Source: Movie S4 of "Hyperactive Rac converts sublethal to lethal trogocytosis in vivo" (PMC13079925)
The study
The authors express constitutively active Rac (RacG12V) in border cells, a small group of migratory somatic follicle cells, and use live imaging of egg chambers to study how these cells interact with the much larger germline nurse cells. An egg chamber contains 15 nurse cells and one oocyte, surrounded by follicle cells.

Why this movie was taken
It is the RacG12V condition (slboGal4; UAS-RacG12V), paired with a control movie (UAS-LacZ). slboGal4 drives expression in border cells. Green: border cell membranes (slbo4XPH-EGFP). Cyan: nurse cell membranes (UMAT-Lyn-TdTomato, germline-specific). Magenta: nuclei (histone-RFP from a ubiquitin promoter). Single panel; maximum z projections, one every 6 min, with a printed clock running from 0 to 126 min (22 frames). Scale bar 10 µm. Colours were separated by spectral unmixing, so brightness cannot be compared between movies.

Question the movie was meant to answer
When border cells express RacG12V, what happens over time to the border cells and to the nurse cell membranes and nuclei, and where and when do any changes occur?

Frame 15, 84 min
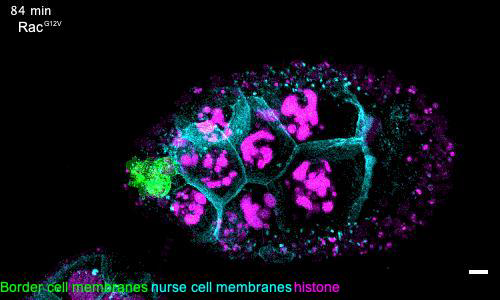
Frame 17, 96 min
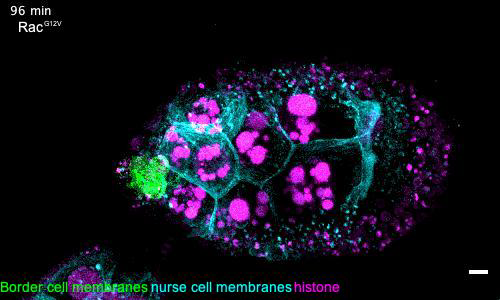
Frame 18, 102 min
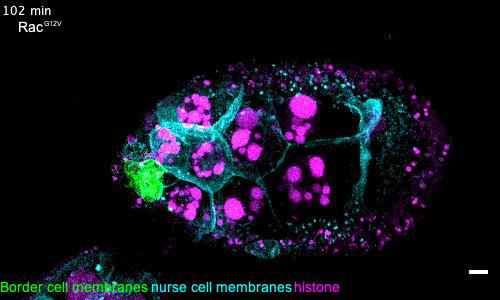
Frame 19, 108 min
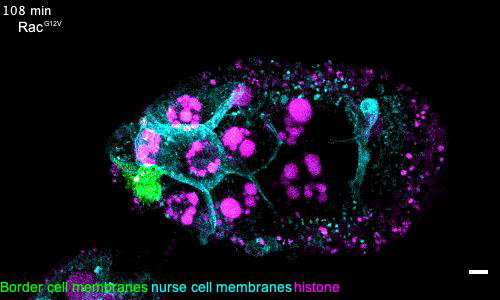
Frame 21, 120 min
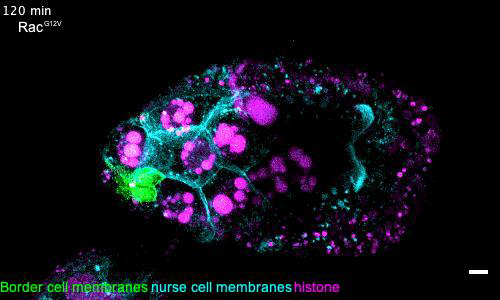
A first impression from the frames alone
Germline partitions fail farthest from the border cells, and the oocyte boundary curls and separates. Seen: posterior borders thin from about 72-78 min. The wall between the two posterior nurse cells is nearly gone by 108 min. The oocyte boundary goes from straight to knobbed, then S-shaped, then two curled pieces by 126 min. Borders next to the border cells remain strong. Inference: the membranes tear and recoil, and the large posterior cells are either more fragile or receive a second insult there. The curling shape change is hard to produce by focus alone.

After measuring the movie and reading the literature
Late nurse cell wall loss in one chamber
In one of one fly egg chamber where it could be judged, the wall between the two nurse cells farthest from the Rac-activated border cells was lost from view about half an hour after their chromatin condensed, and the oocyte border shortened and curled; whether the membranes really opened was not tested.

No test shows that the walls open: that needs z sections, a cytosolic dye or dextran in the same chamber, and a second chamber, and none can be taken from this projection. The nearest existing test leans the other way: the paper's dextran series is still mostly dark inside at +180 min with fragmented nuclei (SI Fig. S1B).

What is seen, in 1 of 1 evaluable RacG12V chambers, is loss of a posterior wall, later than the first reader said. Chromatin condenses at 72-78 min. The wall between the two nurse cells beside the oocyte is then complete; its peak signal falls from 119 at 78 min to 56 at 102, and its continuity breaks at 108 min (0.77) and 114 (0.33). It passes from a broad tilted sheet to a thin line, a stub on the oocyte boundary, then almost nothing. The oocyte boundary shortens from y 91-209 to 97-184 px and ends as two hooks, though a faint link remains and a simpler trace stays above background in at least 0.93 of rows. The one anterior wall measured stays continuous, and the one control opened keeps its walls.

The best explanation is late membrane breakdown in already apoptotic cells, with remnants retracting (about 0.55; inferred). A free stub and rounded ends are hard to get by dimming. The main rival (0.28) is movement of the posterior germline out of the imaged depth: posterior chromatin fades with the wall, p95 240 to 91, while anterior chromatin does not, and boundary signal drops. Posterior follicle nuclei change less, so the stack still covers that region. A chromatin body near the upper edge at 120-126 min hints at leakage, after wall loss; outline area is stable.

Posterior bias, fragility, recoil and a second insult are unproven. S6 and S7 do not frame the posterior. S9 and S11 lack a membrane marker and keep an oocyte border to the end, which does not support general loss of that boundary.

The paper shows this event in Fig. 3B at +108 min, labelled only for nuclei, and draws broken membranes in Fig. 8, yet says no nurse cell membrane rupture was observed. SI Fig. S1's title limits that to before condensation, which this movie does not contradict. Rupture after apoptosis is a known kind of event (openings only). What is left as new is the timing in one chamber, pictured by the authors but not described.

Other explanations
(a) Tilt, sinking or flow carries the posterior germline out of the z stack, about 0.28. For: posterior chromatin p95 falls 240 to 91 with the wall; drift left, posterior end x 461 to 444; the tilted sheet goes before the line. Against: follicle nuclei in the same stacks stay fairly bright and sharp; the oocyte boundary changes shape. Seen: dimming and drift. Untested: depth.
(b) Leakage or rupture of the whole chamber at its upper edge draws posterior contents away, about 0.10. For: the magenta body at 120-126 min. Against: it follows wall loss; outline area is stable. Projection depth untested.
(c) Bleaching, unmixing or display scaling alone, about 0.05. Against: anterior wall and anterior chromatin hold steady. Histone-RFP bleeds into the cyan channel over chromatin but cannot remove a wall from a nucleus-free area.
(d) Piecemeal eating of membrane by follicle cells, about 0.02 alone. The paper reports more uptake on death, but no follicle cell is seen at the central wall.

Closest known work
PMC13079925 (opened; nearest): same egg chamber in Fig. 3B and a cartoon with broken nurse cell membranes in Fig. 8. Differs: it does not describe or time the wall loss, and says rupture was not seen. Left as new: only the timing and order in this one chamber.
PMC8228772 (opened by keyword): in starvation death the whole germline, including plasma membrane and oocyte, is phagocytosed by follicle cells; no partition rupture in the passages returned.
PMC5712531 (opened by keyword): review of mid-oogenesis nurse cell apoptosis and engulfment; no wall rupture in the passages returned.
PMC5752838 and PMC5216131 (not opened, openings only): membrane rupture in secondary necrosis of apoptotic cells; same general kind of event, not a germline syncytium.

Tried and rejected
Global bleaching: rejected (anterior wall and chromatin steady). Whole-posterior focus loss: not supported by the follicle ring, but local movement out of the stack is not excluded. Whole-chamber collapse: rejected, area stable. Cytoplasmic mixing in S9: oocyte grey falls from about 200 to 160 between 95 and 145 min (inverted scale, so more GFP), but a boundary step remains; the edge gradient in the lower row band did not decline steadily (4.2-9.3 from 90 to 145 min) but may follow nuclei instead of the oocyte border, so it decides nothing. Rapid full mixing is not seen there, and GFP could pass through ring canals. S11: yolk edge ragged from about 120-125 min but in place. The S3 boundary trace uses a fixed window on a moving boundary and is a presence check only (0.50-0.94 of rows). The first reader's 72-78 min is condensation and early thinning, not wall loss.

